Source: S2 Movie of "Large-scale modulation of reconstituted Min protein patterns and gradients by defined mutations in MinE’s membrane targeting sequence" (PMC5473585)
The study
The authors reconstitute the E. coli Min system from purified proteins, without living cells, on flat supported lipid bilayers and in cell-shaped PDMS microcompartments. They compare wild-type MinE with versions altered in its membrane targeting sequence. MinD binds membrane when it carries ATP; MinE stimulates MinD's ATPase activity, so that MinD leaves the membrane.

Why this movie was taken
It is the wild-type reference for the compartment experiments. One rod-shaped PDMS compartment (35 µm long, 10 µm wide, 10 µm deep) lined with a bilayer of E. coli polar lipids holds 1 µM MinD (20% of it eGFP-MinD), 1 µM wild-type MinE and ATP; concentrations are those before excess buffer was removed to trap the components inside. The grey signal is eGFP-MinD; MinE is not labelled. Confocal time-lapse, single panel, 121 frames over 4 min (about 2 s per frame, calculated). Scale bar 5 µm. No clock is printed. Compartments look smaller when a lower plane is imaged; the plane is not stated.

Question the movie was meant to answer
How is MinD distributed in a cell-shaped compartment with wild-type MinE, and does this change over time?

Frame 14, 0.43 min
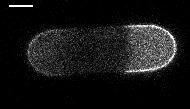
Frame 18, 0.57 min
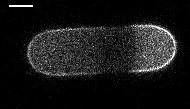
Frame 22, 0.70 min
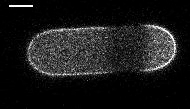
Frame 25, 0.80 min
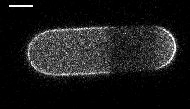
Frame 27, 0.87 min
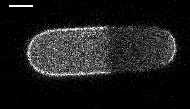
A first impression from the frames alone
Cap retreat nearly pauses before each switch, then speeds up as a rim appears at the far pole. Seen: the old edge slows to about 0.1 µm/s or less (0.20-0.33 min, around 1.47-1.50 min, 2.40-2.60 min and 3.53-3.77 min). It speeds up again within seconds of the first rim at the other pole, while the polar rim of the old cap stays bright. The lumen between the caps dims at the same time. Established: soluble MinD should cross about 30 µm in seconds to tens of seconds, so both ends can share one pool. Inference: the oscillator behaves like a relaxation oscillator. A shrinking cap settles into near-balance between MinE-driven loss and rebinding, and a threshold event at the far pole breaks that balance by taking soluble MinD. The background mentions neither the pause nor the long-range trigger. A changing MinE-to-MinD ratio could also give non-monotonic retreat.

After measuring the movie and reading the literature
Shrinking Min cap slows, then hurries at switch
In one cell-shaped chamber of purified Min proteins, all four shrinking MinD caps slowed about threefold and sped up again a few seconds after MinD began to bind the opposite end, but whether one event causes the other was not tested.

The movie cannot test the proposed cause: it has one wild-type chamber, no labelled MinE and no perturbation. The one test I could make, a simulation, went against a required trigger.

MinD covers one end of the chamber as a cap. MinE strips it at the open edge, which retreats towards the pole until MinD builds a new cap at the other end. The first reader saw the retreat nearly pause before each switch, then quicken as the far rim appears.

The slow-down is real. In 4 of 4 retreats, and 12 of 12 edge traces, the edge runs at about 0.2-0.28, then 0.06-0.12, then 0.2-0.28 µm/s. It slows progressively and never quite stops. The far rim comes first in 4 of 4, by about 2-10 s, or longer with another onset definition. Mean speed is lowest at onset, though single minima scatter by a few frames. The gap between caps dims by 15-17% in three retreats; in the fourth the drop is late. The old polar rim stays bright to its last frames.

The meaning is open. Both ends share one pool, so far-pole uptake should weaken rebinding at the old edge, and the order fits. But any common clock gives a fixed order in a near-periodic cycle, and position and time are confounded, because acceleration always begins 4.7-7.1 µm from centre. Early fast retreat happens while the far pole is bare, and gap brightness does not rise as the edge slows. In a simple one-dimensional Min model with remembered parameters, slow-then-fast retreat appears unaided, and blocking far-half binding delays the end by 0 to about 2 s without abolishing it. MinE gathering on a shrinking cap would serve as well.

The pole-to-pole mutant (S6) shows no clear pause in its kymograph, but its tracking partly failed, so it is a weak control.

The authors' wild-type kymograph in Fig 3 already displays the bend; the text I read does not mention it. The nearest paper opened, from the same lab, says trailing disassembly accompanies assembly at the other pole. What remains new is a measured slow-down and its timing, in one chamber. Two closely titled papers and several mutant figures were not opened.

Verdict: a clean kinetic detail of a known coupling. Decisive next: block or bleach the new cap, with labelled MinE, in many chambers.

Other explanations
1. MinE build-up on a shrinking cap sets the speed-up; the far pole is a parallel readout of the same clock (about 40%). For: blocked-far-half model still quickens. Against: nothing direct; MinE is unlabelled, so untested.
2. Far-pole MinD uptake is the necessary trigger, as the first reader inferred (about 12%). For: order in 4 of 4, clear dimming in 3 of 4. Against: fast early retreat without a far rim, model block; a fixed lag in a near-periodic cycle is expected from any common clock.
3. Position effect: a fixed spot or chamber shape (about 10-15%). For: acceleration always begins 4.7-7.1 µm from centre, so position and time are confounded in all 4 retreats. Against: mirror-symmetric, on straight wall.
4. Artefact: drift, splicing, edge fitting, saturation (<3% for the slow-down). Against: 12 of 12 traces, no frame jump, same bend in the authors' kymograph. For the dimming only, out-of-focus glow from receding membrane signal is not excluded (about 20%).

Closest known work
Nearest, PMC4215534 (opened): same lab, WT Min in the same kind of compartment. States that trailing-zone disassembly was 'accompanied by assembly of a new MinD/E zone at the other pole', with MinE peaking at the trail. Same: retreat coupled to far-pole assembly. Left as new: the threefold slow-down, its timing to far-rim onset, and the gap dimming, none found in the passages read (its figures were not viewed).
PMC3854456 (opened): model; MinD released at one pole diffuses and preferentially binds the opposite pole. Same transfer; no edge speed found.
PMC8175580 (opened): lateral mass redistribution through the bulk drives pole-to-pole oscillation. Same class; no retreat kinetics found.
PMC4446092 (opened): in vivo kymographs and model, 'box to spearhead' shapes; no pause tied to the far pole found.
PMC6803595 (opened): review; MinE zone at the retreating rim. It cites Halatek & Frey 2012 (canalized MinD transfer) and Vecchiarelli 2016 (toggle switch with cytoplasmic MinD depletion), which may hold this result; neither was opened.
PMC2749335, PMC7276532: searched inside, no matching words.

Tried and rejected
Frame-splice and intensity checks: nothing found. Rounded end as the cause of the kink: rejected, straight wall. Rising bulk pool as the edge slows: looked for, not seen. Step dimming in every cycle: not clear in R2's fixed window. Speed minimum exactly at onset in every cycle: not so, only in the mean. Far-pole trigger in simulation: block did not abolish quickening. S6 as control: two traces stuck near 3.5 µm and a third ended in a plateau; the L2 trace shows only a mild dip (0.51 to 0.38 to 0.66 µm/s). Not done: lag-shuffle test (four near-periodic events are too few) and a bleaching correction (cap interior about 95 in cycle 1, about 78 in cycle 2; the kink is unchanged).

